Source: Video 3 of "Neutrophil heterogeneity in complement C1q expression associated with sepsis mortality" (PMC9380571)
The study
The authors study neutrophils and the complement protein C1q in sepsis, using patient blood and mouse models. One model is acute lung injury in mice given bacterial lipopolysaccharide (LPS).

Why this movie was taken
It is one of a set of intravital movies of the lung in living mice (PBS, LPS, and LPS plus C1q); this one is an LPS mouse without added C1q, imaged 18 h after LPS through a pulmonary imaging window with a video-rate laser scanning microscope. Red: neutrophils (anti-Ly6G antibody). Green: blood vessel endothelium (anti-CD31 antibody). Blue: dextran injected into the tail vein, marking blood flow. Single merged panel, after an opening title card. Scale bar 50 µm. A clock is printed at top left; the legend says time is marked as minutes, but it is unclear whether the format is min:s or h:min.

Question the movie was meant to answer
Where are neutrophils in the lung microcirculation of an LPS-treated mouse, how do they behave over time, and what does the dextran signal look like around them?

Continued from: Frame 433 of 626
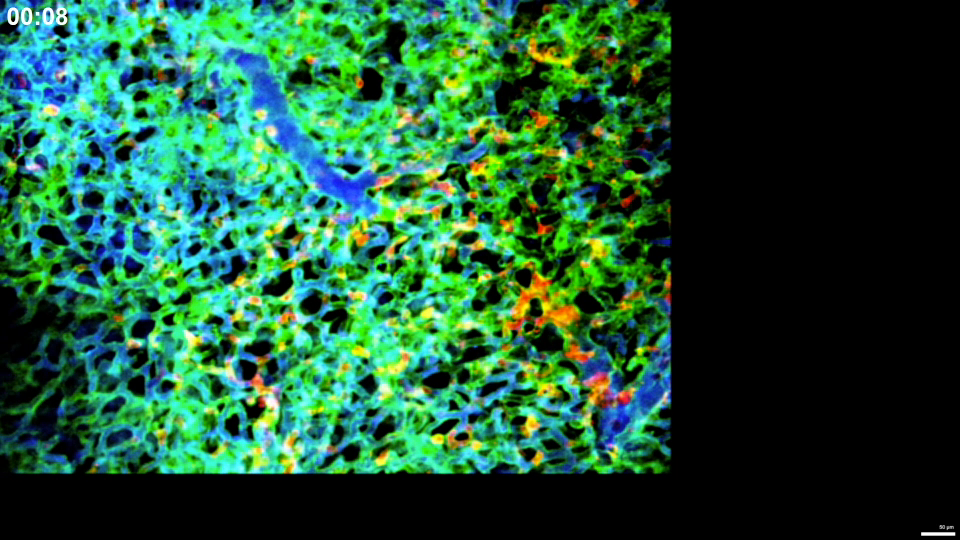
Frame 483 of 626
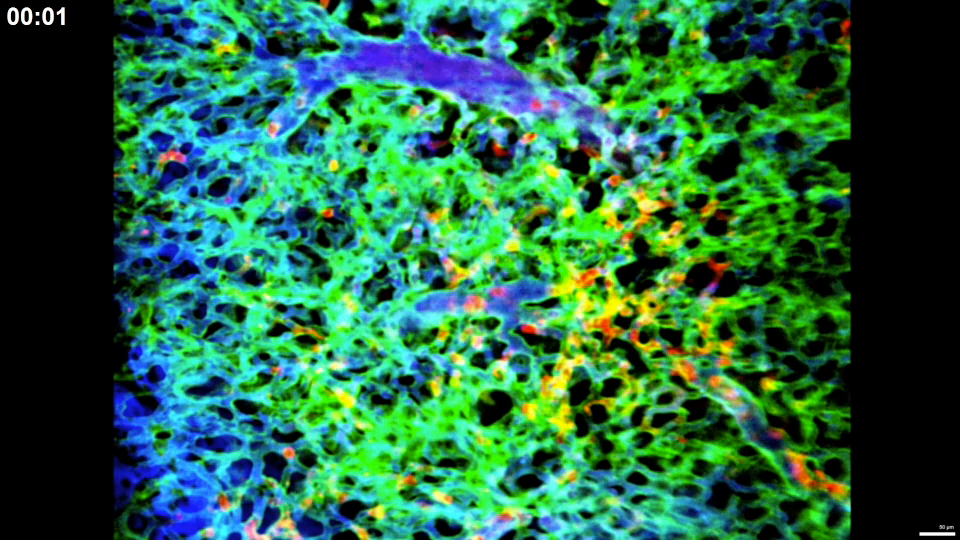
At the last time point of the second field, 00:09, much of the neutrophil group has moved off the vessel end into the capillaries just beyond. Ly6G falls by more than a third at the junction, to under half its area at the start of this field, while it strengthens around the small airspaces ahead. The group therefore lasts but advances, rather than plugging one spot. In the wide vessel, the clump has separated into rounded cells with dextran between them, now strung closer to the junction. Both movements lead toward the capillaries, which supports an arteriole, although crawling is possible.

A third field follows, to be read as a new population. Neutrophils crowd a broad patch of capillaries between the ends of two smaller vessels, and most keep their places from 00:00 to 00:01, moulded to the mesh. One of those vessels holds a row of cells with a dense group farther along and only dim dextran; the other has rounded cells that shift slightly amid dextran. The mesh beyond the patch is dextran-poor, which fits obstruction, low flow or uneven depth.

The largest vessel stays dextran-filled with few distinct cells. Diffuse dextran in gaps at the opposite edge could be leak or deeper vessels.

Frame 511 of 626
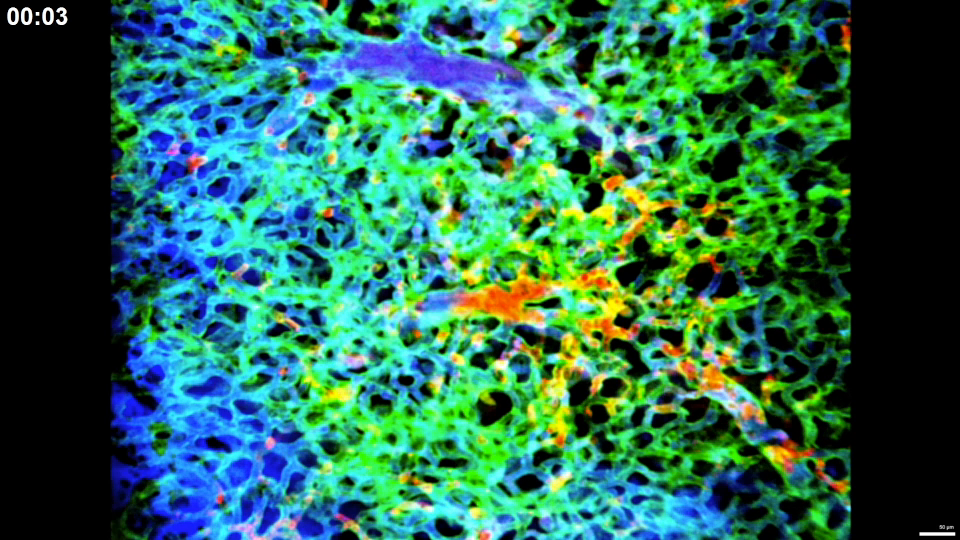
Neutrophils have abruptly packed the end of the small central vessel, right beside the capillary patch they already crowded. From 00:01 to 00:02 this lumen holds a few rounded cells amid dextran; by 00:03 a Ly6G-positive mass roughly 100 µm long, probably dozens of cells, fills its end, while dextran remains in the opposite part. The patch keeps most of its cells, so the mass probably came with blood and backed up behind occupied capillaries, as in a feeding arteriole. Preformed clump or rapid pile-up remain possible, since its arrival fell between time points.

The mass displaces plasma, but the mesh beyond was already dextran-poor, and a few segments there even gain dextran, so new obstruction is not shown. The other small vessel keeps its dense group while nearer cells rearrange.

Dextran also brightens in gaps near the opposite edge by 00:03. Leak is possible, but the capillary pattern shifts simultaneously, making a change of focal depth likelier.

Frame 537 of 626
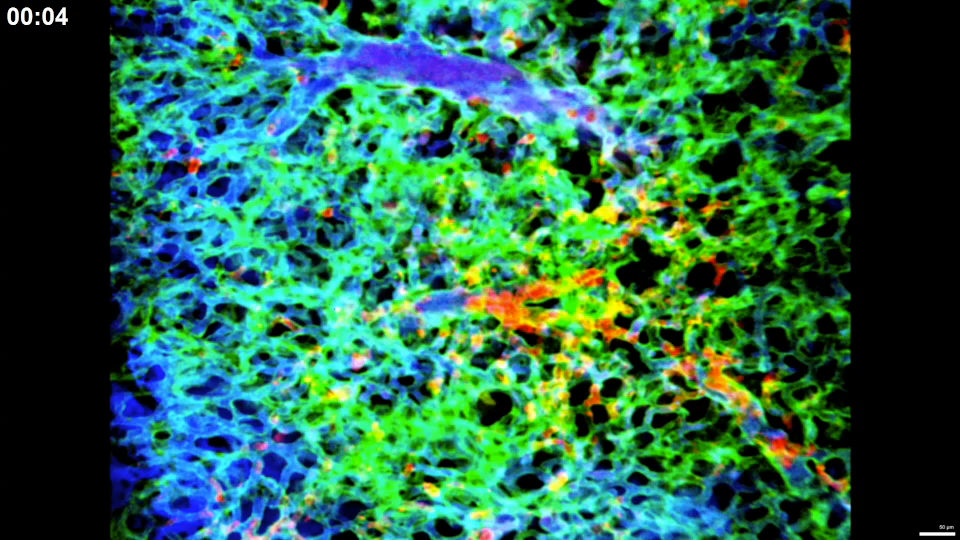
The packed neutrophils at the end of the small central vessel are moving toward, and probably into, the capillary bed. From 00:03 to 00:04 the mass's rear edge retreats about 20 µm, dextran follows into the freed lumen, and its front now divides into two arms around the branching mesh. Blood pressure behind the cells probably drives this, which strengthens the feeding-arteriole reading, although crawling remains possible. A mass that deforms and splits this readily is held by loose contacts, if by any, yet most of it stays lodged.

In the capillary patch, Ly6G thins near the largest vessel's tapered end and along segments below the mass, so retention is partly reversible. The dextran-poor mesh beyond shows no clear refilling. In the other small vessel, the farther group stays beside dextran while nearer cells rearrange.

Several single neutrophils keep their places in dextran-rich capillaries toward the opposite edge. Many gaps there darken again, which fits changing focal depth better than accumulating leak.

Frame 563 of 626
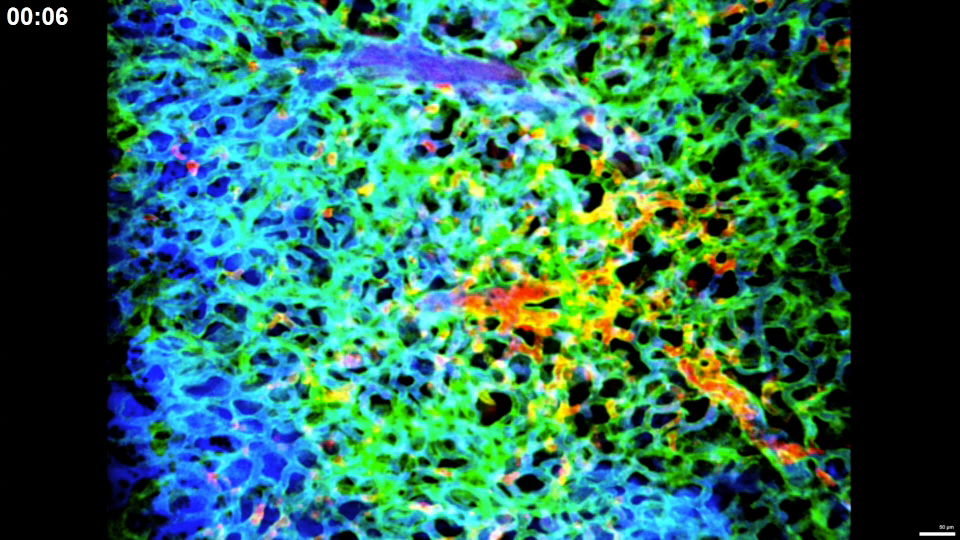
The packed neutrophils stay lodged at the end of the small central vessel but are rearranging rather than steadily clearing. By 00:05 their Ly6G signal thins along the upper arm and spreads through capillaries just ahead, and it changes little by 00:06. The rear edge does not retreat further and overlaps dextran, so inward movement has slowed or stopped, probably because the narrow segments ahead are already occupied.

Neutrophils also extend along the other small vessel: by 00:05 its near cells form a dense Ly6G-positive column that shortens the dextran-marked gap to the farther group, and a narrow gap still separates them at 00:06. New arrivals or spreading of the existing groups could do this. Ly6G strengthens again in the patch near the largest vessel's tapered end, so the earlier thinning was not lasting clearance.

Several single neutrophils in dextran-rich capillaries hold their places, one curved cell changing shape. Dextran in nearby gaps brightens again as the largest vessel's profile narrows, which favours a focal shift, though leak is not excluded.

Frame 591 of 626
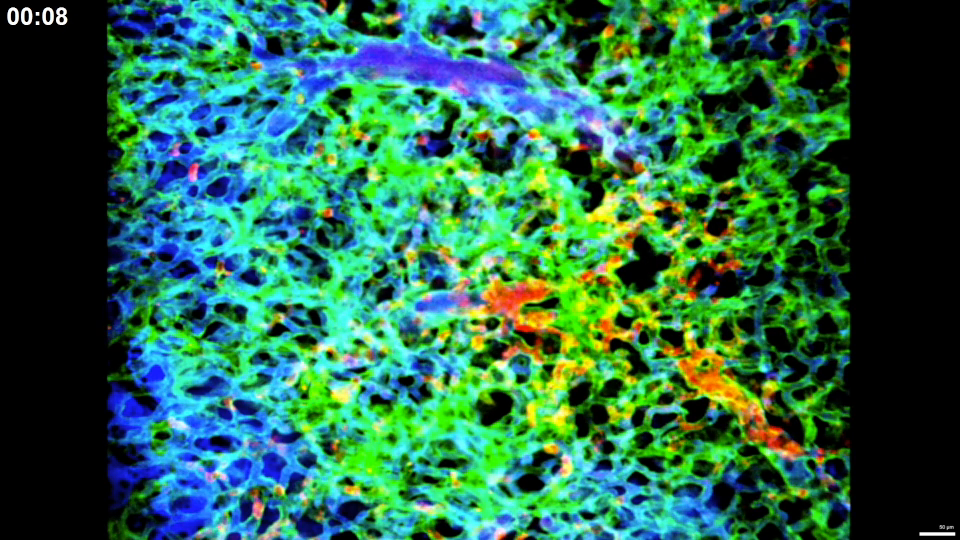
The packed neutrophils in the small central vessel resume clearing from the rear, so the stall I inferred at 00:06 was only a pause. Their rear Ly6G signal is still mixed with dextran at 00:07; by 00:08 the edge lies roughly 30 µm nearer the capillaries, with a dextran-filled lumen behind it. The dense remainder stays lodged at the branching point. Cells probably squeeze onward in bursts as downstream segments free up, since Ly6G also thins in the capillaries just ahead and in the patch near the largest vessel's tapered end. Those losses suggest onward transit, but the mesh beyond stays dextran-poor, so restored perfusion is not shown.

In the other small vessel, the neutrophil column meets the farther group at 00:07 and closes the last dextran gap between them, while dim dextran marks the vessel beyond. This vessel is packing more tightly as the central one partly clears, so neighbouring vessels do not change in step.

Single neutrophils in dextran-rich capillaries mostly hold their places. Gaps there darken as the largest vessel's profile widens again, the reverse of the previous change, so focal shift explains this better than accumulating leak and may exaggerate some Ly6G losses.

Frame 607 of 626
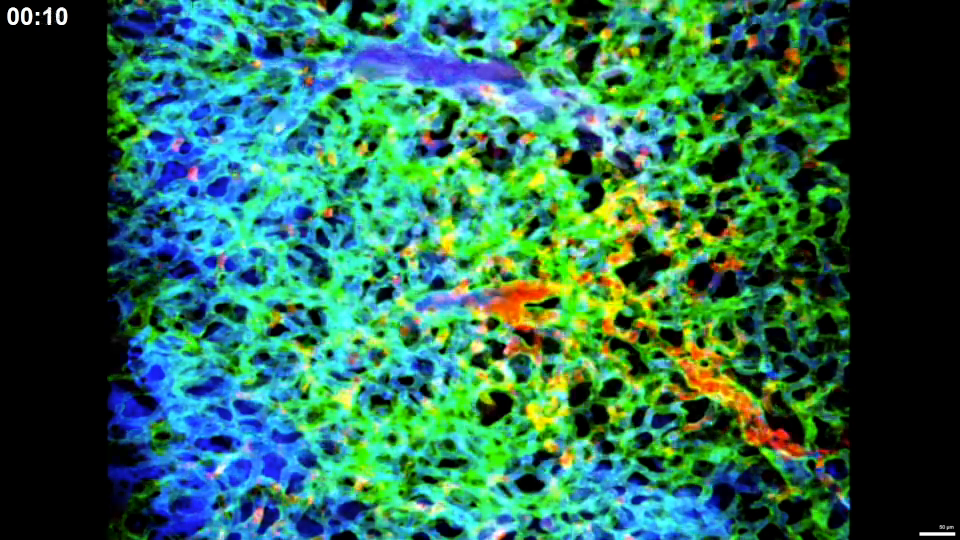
The neutrophils lodged in the small central vessel have stopped clearing again, so this group keeps advancing in bursts while its core stays put. From 00:08 to 00:10 its rear edge retreats no further. The dense Ly6G-positive part remains wrapped around the branching point, and its lower arm becomes shorter and more compact. Dextran behind it looks thinner and mixes with the rear cells; a few newly arrived neutrophils could do this, but the largest vessel also pales, so a focal shift may contribute.

Ly6G strengthens again in the patch near the largest vessel's tapered end, which weakens my reading of its earlier loss as lasting onward transit. The column in the other small vessel persists with minor rearrangement, and the mesh beyond stays dextran-poor.

In dextran-rich capillaries, at least two single neutrophils hold their places throughout, while a curved cell appears beside an airspace at 00:09 and fades by 00:10. Long arrest and brief stops therefore occur close together, probably reflecting local differences in capillary width, adhesion or flow.

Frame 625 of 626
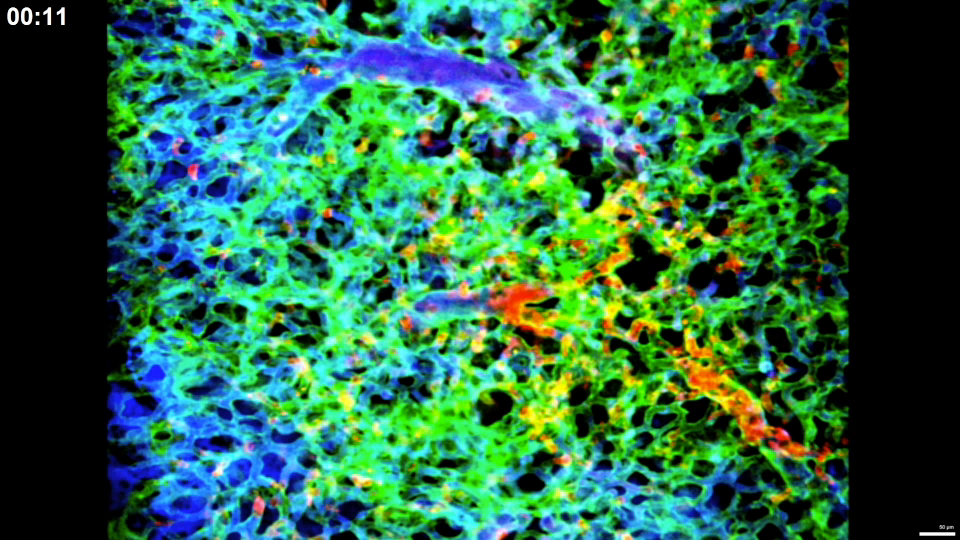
The neutrophils at the end of the small central vessel remain lodged from 00:10 to 00:11, eight recorded steps after they packed it, but their arms reshape again. The lower arm lengthens along its branch while the upper one shortens slightly, and dextran fills the lumen behind more clearly. Cells are probably still being pressed into the capillaries, although the largest vessel also widens and brightens, so a focal shift contributes. Sharper Ly6G in the patch, now outlining a large airspace, may have the same cause.

The column in the other small vessel persists, and the mesh beyond stays dextran-poor. In dextran-rich capillaries, several single neutrophils still hold their places.

Across all three fields, neutrophils form deformable groups that move from wider vessels toward the capillaries. The first field's mass travelled together along an open lumen, then broke up at a fork; the second field's group advanced into the mesh; the third's was still lodged at the end of recording. Contacts strong enough to travel with but breakable under load, followed by trapping in narrow segments, fit best. The adhesion itself, blocked flow and leak remain unproven.

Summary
The lung's capillary mesh forces neutrophils to deform, and 18 h after LPS it holds many of them, some briefly and others for most of a recording. Clock units are uncertain, and each field is a separate population. In the first field, a mass about 75 µm long appears in a wide vessel between 00:07 and 00:08, slides outward together with dextran beside it, breaks over a fork at 00:13 and partly clears by 00:16. In the second, a large group at a vessel-to-capillary junction shifts steadily into the mesh between 00:05 and 00:09 without clear net loss, while a clump in the adjoining lumen loosens, gains cells and draws closer. In the third, neutrophils crowd a capillary patch before a mass roughly 100 µm long fills the neighbouring vessel end between 00:02 and 00:03. Its rear edge later retreats in bursts, and the remainder is still lodged around the branching point at 00:11, while a second small vessel packs progressively. Cells probably travel as breakable clumps, lodge at narrowings and are pushed onward by pressure. The shared direction of movement suggests arterioles, but flow and adhesion were not measured.

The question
The movie answers this partly. Location is clear: neutrophils occupy capillaries singly and in groups, and also pack larger vessels near their capillary ends (frames 169, 217, 295, 511). Behaviour is fairly clear for groups, which arrive, travel, deform, divide or persist (frames 217 to 261, 435, 537, 625); a few single cells can be followed, such as one in the first field's straight branch, but most cannot. Dextran lies beside the masses, is reduced within them, refills vacated lumen, and is sparse in much of the mesh beyond (frames 227, 369, 625). Displacement by cells, poor flow and uneven depth could all contribute, so blockage is unproven. The companion PBS movie shows only sparse single neutrophils, with Ly6G over less than 1% of its tissue against about 4 to 6% here, and no mass in its wide vessel. That fits an LPS effect, but it is one field, and these examples were chosen for aggregates. The third field also appears, in a wider view, in the companion LPS movie, so the two are not independent.

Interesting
First, the first field's mass moves about 85 µm as a unit through a lumen far wider than one cell, then divides at a fork. I am fairly confident of the movement, less so that the cells adhere directly. In smoke-exposed mice with influenza, platelet-rich neutrophil aggregates block lung microvessels (PMC10906226), so platelets could be the glue; a platelet label and integrin blockade would test this. The third field's mass, which appears within one step, may likewise have been preformed.

Second, the mesh beyond the third field's mass is dextran-poor before it arrives (frame 483). Low flow may therefore precede packing and favour retention, rather than only result from it. After kidney injury, retained neutrophils do reduce lung capillary flow (PMC12077900), so both orders are plausible. I am moderately unsure, because focal depth varies. Z-stacks with labelled red cells, tracking flow before and after arrival, would test the order.

Third, dextran fills some gaps at the third field's edge, across from the crowded vessels, and remains at 00:11. If these are airspaces, leak may not coincide with neutrophil masses. Confidence is low, since brightness rises and falls with focus and deeper vessels are possible. Optical sections with an airspace marker, dextrans of several sizes and neutrophil depletion would test this.

